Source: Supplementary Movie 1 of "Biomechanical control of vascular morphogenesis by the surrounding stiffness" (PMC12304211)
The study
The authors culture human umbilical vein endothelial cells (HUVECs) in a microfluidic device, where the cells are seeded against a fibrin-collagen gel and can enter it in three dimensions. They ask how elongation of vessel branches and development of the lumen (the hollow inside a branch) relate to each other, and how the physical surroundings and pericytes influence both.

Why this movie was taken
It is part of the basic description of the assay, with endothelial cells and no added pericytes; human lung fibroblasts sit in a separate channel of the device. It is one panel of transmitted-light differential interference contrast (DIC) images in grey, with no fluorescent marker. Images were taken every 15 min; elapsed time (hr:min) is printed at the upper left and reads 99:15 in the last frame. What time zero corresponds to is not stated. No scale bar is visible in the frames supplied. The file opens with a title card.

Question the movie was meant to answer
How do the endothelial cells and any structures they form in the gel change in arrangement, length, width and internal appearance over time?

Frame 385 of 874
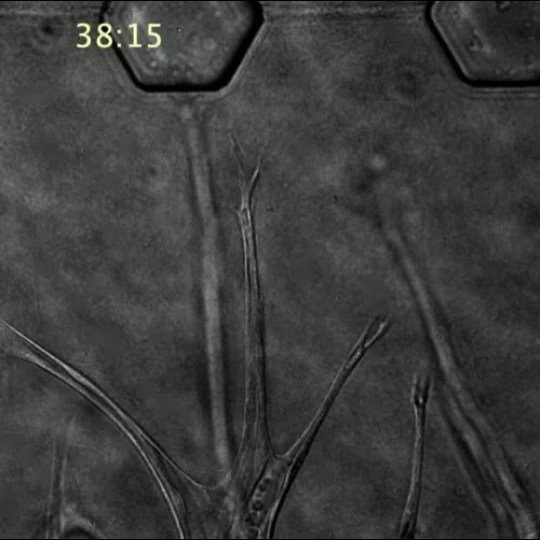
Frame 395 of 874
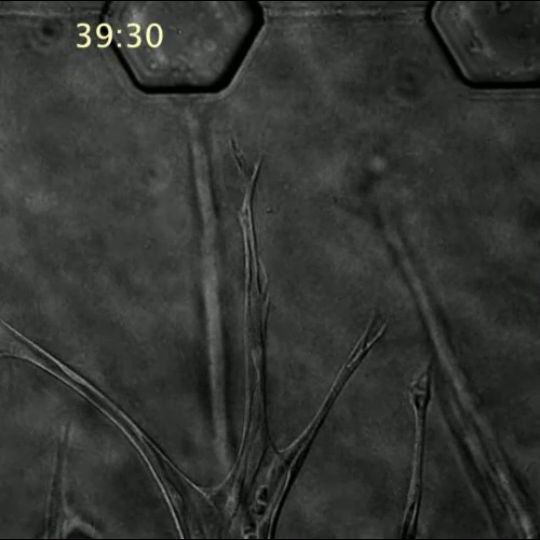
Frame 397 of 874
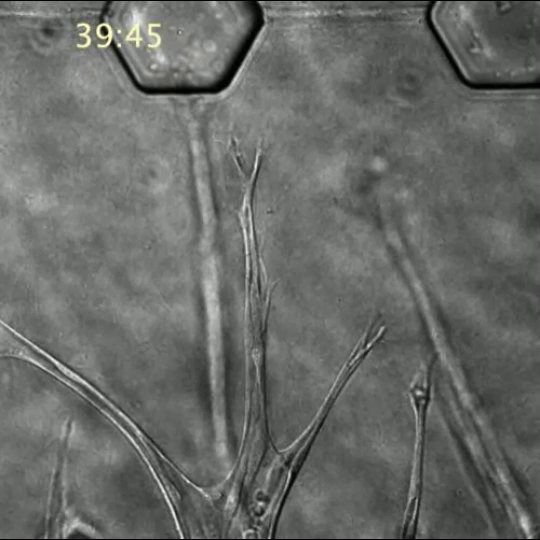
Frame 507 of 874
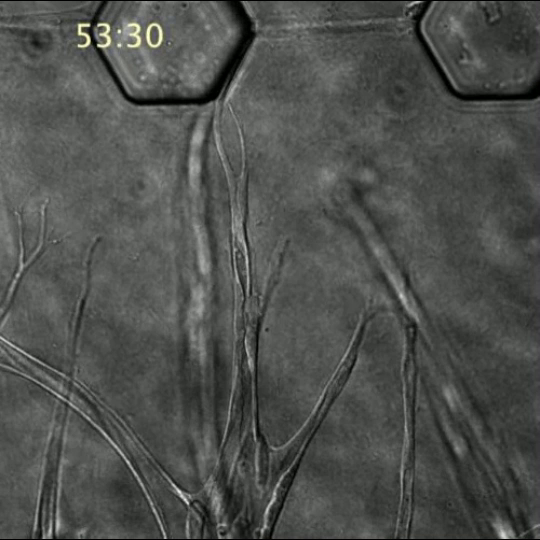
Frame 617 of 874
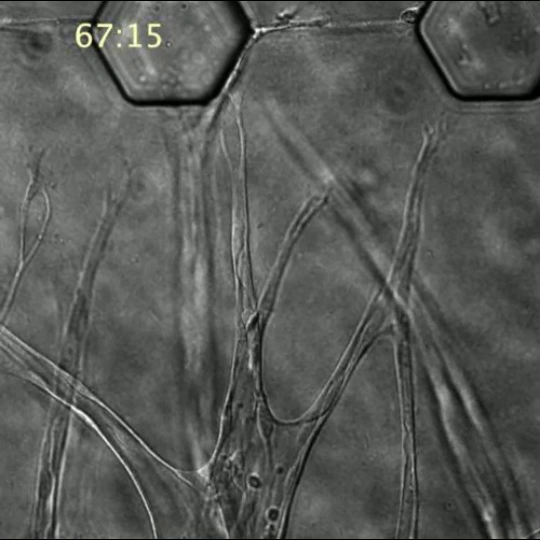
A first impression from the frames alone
Branch forks travel forward, so the trunk grows from behind by merging its branches. Seen: the right-hand concave edge hardly moves until about 38 h, then advances steadily to the end and rounds from a V into a smooth U. The fork between the old stalk and the side branch is a separate site. It also shifts toward the tips, mainly between about 68 and 80 h, then holds. The left arc advances much less. Inference: neighbouring branches may be zipped together from their bases by cell-cell adhesion and contractile edge cables, or a filling trunk may push the web forward. Either would add trunk width and length without tip growth, giving a second mode of elongation beside tip extension. The faster phase follows the bridge between the right and short sprouts, so added tension from that bridge is possible.

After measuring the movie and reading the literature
Vessel trunk fills in its own forks
In one movie of lab-grown vessel sprouts, three of the four corners examined between neighbouring branches slowly filled in, two toward the growing tips and one backward toward the parent vessel; what drives this was not tested.

The tests that would settle this (depth imaging, wall labels, inhibitors) cannot be run on one unlabelled plane, and none of five other movies follows a fork for long enough. What follows rests on one field: three of four corners examined could be traced, and all three filled in.

The stage drifted about 15 pixels against the fork motion and hid part of it. After correction, the right crotch advanced about 120 pixels (roughly 66 um, scale from Fig. 1a) between frames 151 and 867. Gel patches ahead of it mostly moved by no more than about two pixels per 40 frames, though the texture may lie at another depth and late loop-centre matches shifted more.

The first reader's details need correction. The crotch did not wait until 38 h: it crept at 0.76 px/h, then ran near 2.1 px/h from 53 to 78 h. The left arc moved about two thirds as far and sped up in the same window. The fork between old stalk and side branch is doubtful because those branches cross in depth.

The most telling site is one the reader did not list. Where the right branch joined the short sprout, the concave underside of the arch filled backward, toward the parent, by about 53 pixels. So the corners are not simply travelling with the tips. This does not by itself exclude zipping, which could also run backward from a join. Against zipping at the right crotch, branch walls farther along stayed nearly in place, the V opened into a U, and I saw no lasting double wall.

My preferred reading, at about 50%, is that a widening, lumen-bearing trunk webs over its concave corners. Widening alone predicts about 20 of 60 pixels on a crude estimate. Several measurements count against a common driver: the outer trunk edge did not speed up at 53 h, the right and left sites disagree at other times, and the arch did not accelerate. The new bridge forms just before the faster phase, so transmitted tension is not excluded, although the creep began earlier. Cause is untested.

The paper prints frames showing the advanced fork and studies lumen and branch expansion; I found no report or plot of fork motion in what I searched. Figs 3 and 5-9 were not opened. The nearest opened paper describes coalescent angiogenesis in chick membrane; flow-dependent fusion is known in yolk sac. What remains new is small: speeds for open fork corners in one sprout cluster, including one filling backward.

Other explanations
1. Zipping by cell adhesion (20%). For: the crotch moves along the fork; an arch filling backward is also compatible. Against: inner edges away from the right crotch stay nearly in place; V opens to U by eye; no persistent double wall. A short line below the apex at frame 867 keeps it open, and 3D was not imaged.
2. Contractile edge cable (17%, may coexist). For: smooth concave arcs at 3 sites. Untested: no actin or myosin label.
3. Tension from the new bridge as main driver (8%). For: the bridge forms at about frames 450-507, just before the ~53 h speed-up. Against: creep predates it and the unbridged left arc also speeds up; but both share one trunk, so transmitted tension is not excluded.
4. Pure geometric widening: about one third of the travel on a crude estimate; insufficient alone.
5. Drift, focus or bulk gel motion (5%): post and gel patches stay still while the edge moves. The refocus after ~720 and late loop-centre shifts weaken late values.
6. Overlap in depth: likely for the side fork, unlikely for the right crotch.

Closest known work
NEAREST, opened by passages: PMC8669669, coalescent angiogenesis in chick CAM; parallel capillaries coalesce as tissue islands vanish, the reverse of intussusception. Same: vessels join by loss of tissue between them. Differs: perfused in vivo mesh and enclosed islands.
PMC4138559 (opened by passages; review citing Udan 2013): yolk-sac vessels enlarge by endothelial migration and fusion, dependent on blood flow. Differs: in vivo, flow-driven.
PMC12304211 (source, passages): lumen and branch expansion in the same assay; no fork motion found.
Abstract only: PMC12527913 (concave epithelial edges move purse-string-like); PMC11767722 (month-long HUVEC lumen networks under perfusion), which may contain similar events.
LEFT AS NEW: hour-by-hour speeds for open fork corners in one HUVEC sprout cluster, including one that fills backward.

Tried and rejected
Stage drift and bulk gel motion: drift is real but opposite to the crotch motion. Bridge tension as sole trigger: motion predates it and the left arc also speeds up; timing remains suggestive. Forward-only motion: the arch moves backward. Pure widening: predicts about 20 of 60 px, crude. A single shared driver: weakened, because the sites disagree outside 53-78 h and the outer edge shows no matching speed-up. Failed measurements: side-fork trace, right inner-edge trace before ~500 and left y=400 trace after ~800. Replication in five other movies was not possible.

